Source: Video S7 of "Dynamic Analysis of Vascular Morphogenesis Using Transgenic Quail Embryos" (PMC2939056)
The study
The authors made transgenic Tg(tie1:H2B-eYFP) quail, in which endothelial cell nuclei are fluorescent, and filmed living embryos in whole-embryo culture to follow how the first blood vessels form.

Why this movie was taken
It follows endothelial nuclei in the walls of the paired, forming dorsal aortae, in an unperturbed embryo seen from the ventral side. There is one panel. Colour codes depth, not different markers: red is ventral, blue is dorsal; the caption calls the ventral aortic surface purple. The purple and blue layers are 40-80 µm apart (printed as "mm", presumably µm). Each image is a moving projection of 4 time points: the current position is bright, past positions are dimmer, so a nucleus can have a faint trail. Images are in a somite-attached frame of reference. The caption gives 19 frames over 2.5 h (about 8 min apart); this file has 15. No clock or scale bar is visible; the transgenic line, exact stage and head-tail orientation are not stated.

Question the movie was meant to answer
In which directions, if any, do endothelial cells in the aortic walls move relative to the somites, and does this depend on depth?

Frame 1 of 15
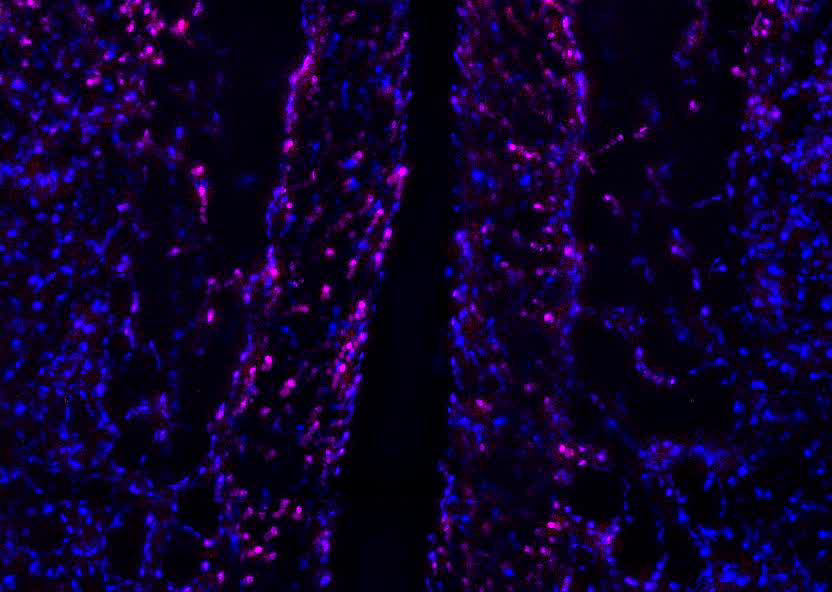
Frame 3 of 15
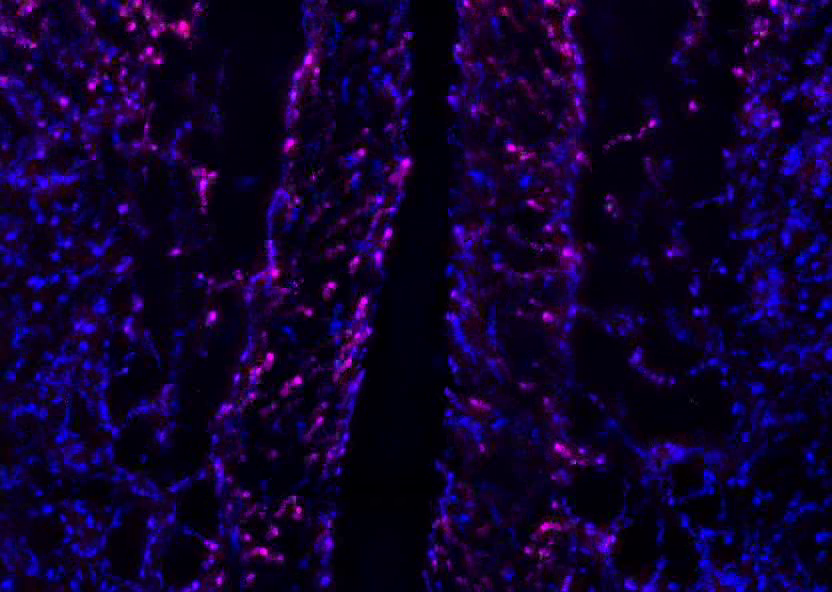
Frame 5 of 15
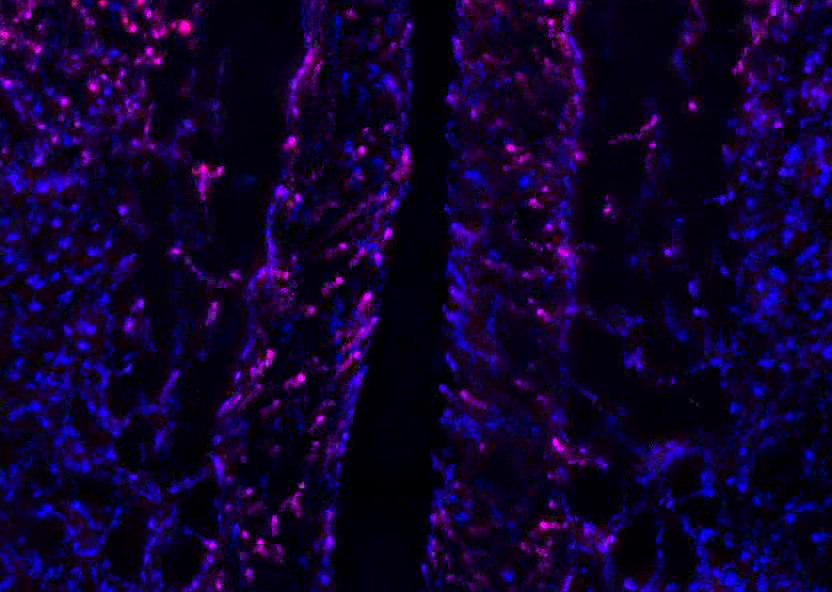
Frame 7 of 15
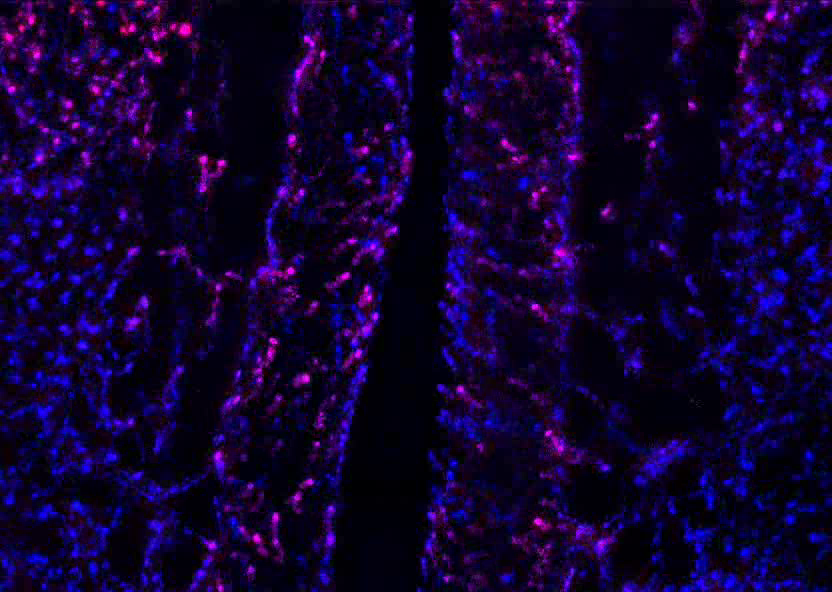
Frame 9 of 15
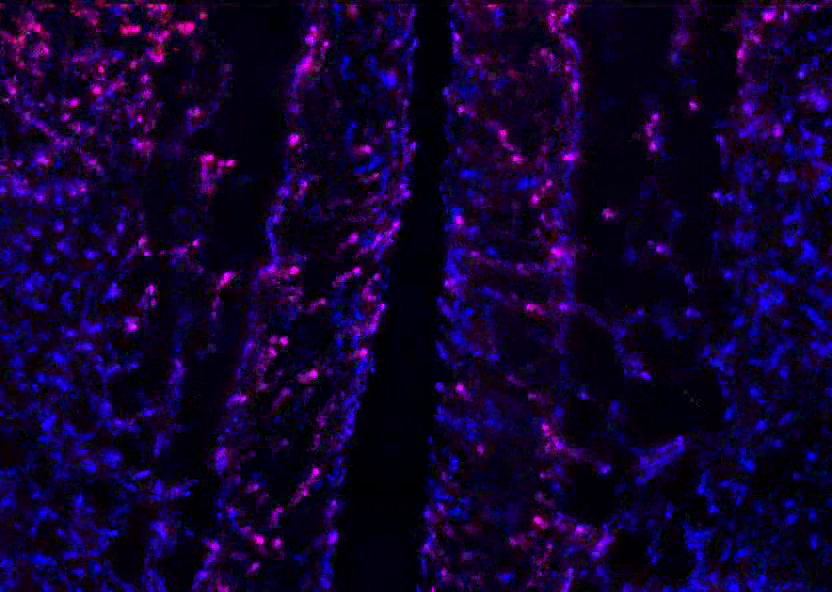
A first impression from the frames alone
One bright endothelial signal becomes two nuclei, and one crosses the gap toward the aorta. Seen in frames: in frame 1 there is one bright ventral head with a trail along the body axis. By frames 3-5 it has a T shape, by frames 6-7 two heads are distinct, and by frames 11-15 the medial head lies well into the avascular gap while the other stays near its place. Inference: either a division whose medial daughter becomes a migrating or sprouting cell, or two overlapping nuclei of which one leaves. A roughly right-angle change of direction with one cell staying behind suggests a new connection from plexus to aorta. My notes missed this event.

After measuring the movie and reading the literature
Two queued vessel cells; leader enters empty gap
In this one event, a bright streak beside the forming aorta is already two separate nuclei in a row at the start; the front one then moves a little over half-way across the vessel-free gap, while the one behind moves up near the turning point and stops, and no division is seen.

The reader saw one endothelial signal become two, one of which crossed the gap towards the aorta. The medial move is real in this one event. The splitting is not.

What could not be tested comes first. The movie is a projection of four time points with no raw stacks or membrane label. Whether the cells are joined, why the leader turns and whether a vessel forms are all unknown.

What is seen: in frame 1 the streak already has two resolved maxima in single file, 21 px apart, with a clear dip between them. From frame 2 to frame 6 new signal appears ahead of both heads in 4 of 4 steps. The front nucleus turns medially while the one behind climbs the plexus edge, and the T in frames 3-5 is where these tracks come within 10 px. By frame 15 the leader has moved 48 px medially. The follower has moved 34 px along the axis and halted, so it was not stationary until about frame 9. The leader is still short of the aortic wall.

Two checks weaken my first reading. The lower spot is brighter than the upper one (1.09), and I took that as proof that it was not a trail. Across the movie, however, 31 of 189 vacated spots are at least that bright relative to the new head, partly because of crowding. The two simultaneous fronts are now the main evidence. Second, 5 of 5 sampled heads in this gap and 5 of 6 in the opposite gap move towards image right, which is medial on one side and lateral on the other. A regional shift could contribute, although the follower moves only 3 px while the leader moves 17, so a uniform shift does not fit.

Identity through the crossing is inferred: a greedy tracker merged the tracks, but the straight pairing is shorter in 14 of 14 steps. A swap would not bring division back. Summed signal around each nucleus does not halve, unlike the division signature in Fig. 3g.

Strings of nuclei also lie in the gap in 2 of 4 other movies, S3 and S6; in S6 several membrane-labelled strands appear to break or retract. This exact event was tracked in none of them.

The source paper already describes chain migration, direction switching and avascular areas invaded by plexus cells, as well as cells leaving laterally. It does not mention this pair. Turning and overtaking within sprouts are known in mouse explants (PMC6594931).

Verdict: a real but ordinary migration event, about 0.8 likely as described, with a division not supported and a new connection not shown.

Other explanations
1. Division during the movie with a migrating medial daughter: about 0.04. Against: two resolved maxima in frame 1 and no brightening, shrinking and halving. For: none seen. Sisters from a division before frame 1 cannot be tested.

2. Passive or regional tissue shift explains much of A's medial move: about 0.1. For: from about frame 9 (or 11) to 15, 5 of 5 sampled left-gap heads move image-right (medial there, +3 to +20 px) and 5 of 6 right-gap heads also move image-right (lateral there, +8 to +42 px). These heads were hand-picked. Against: A moves +17 px while neighbour B moves +3 px, and amounts vary 0-42 px, so no single uniform shift fits. Patch drift estimates were unreliable.

3. Identity swap between A and B: about 0.05. For: greedy tracking merges them. Against: longer jumps in 14 of 14 steps. The biology would be similar.

4. Medial head is only a residual past position: about 0.01. Against: it stays bright and advances to frame 15.

5. Completed new plexus-to-aorta connection: not seen; A is still short of the wall at frame 15.

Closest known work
PMC2939056 (opened; source paper), the nearest. Same: chain migration, direction switching and plexus cells invading the avascular area. Differs: no individual account of this pair. What is left as new is only the single-event detail that the follower stops near the corner; no new principle.

PMC6594931 (opened, passages): mouse aortic explants in vitro; cells in a sprout overtake and make U-turns. Same: neighbouring cells in a file behave differently. Differs: in vitro, and overtaking rather than a turn with the follower halting.

PMC4654812 (not opened; search opening only): computational tip-cell overtaking.

PMC3667859 (not opened; search opening only): Tie1 reporter quail, circulating endothelial cells.

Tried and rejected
Template matching of S7 to S6, to find the same cells with a membrane label: best correlation 0.08. Controls in S6 are 0.45 at one frame and 0.17 at three frames, but S7 frame 1 against its own frame 15 is also 0.08, so shared origin is undecided.

Patch drift by phase correlation: cumulative and direct estimates disagree (one gives an implausible 66.8 px), so not used.

Greedy single-object tracking merged A into B at frame 4. Two-object pairing replaces it.

Brightness alone as proof that B is not a trail: weakened by 31 of 189; my earlier nine-spot sample was too small and hand-picked. A first run of the movie-wide test stopped with an error and was repeated.

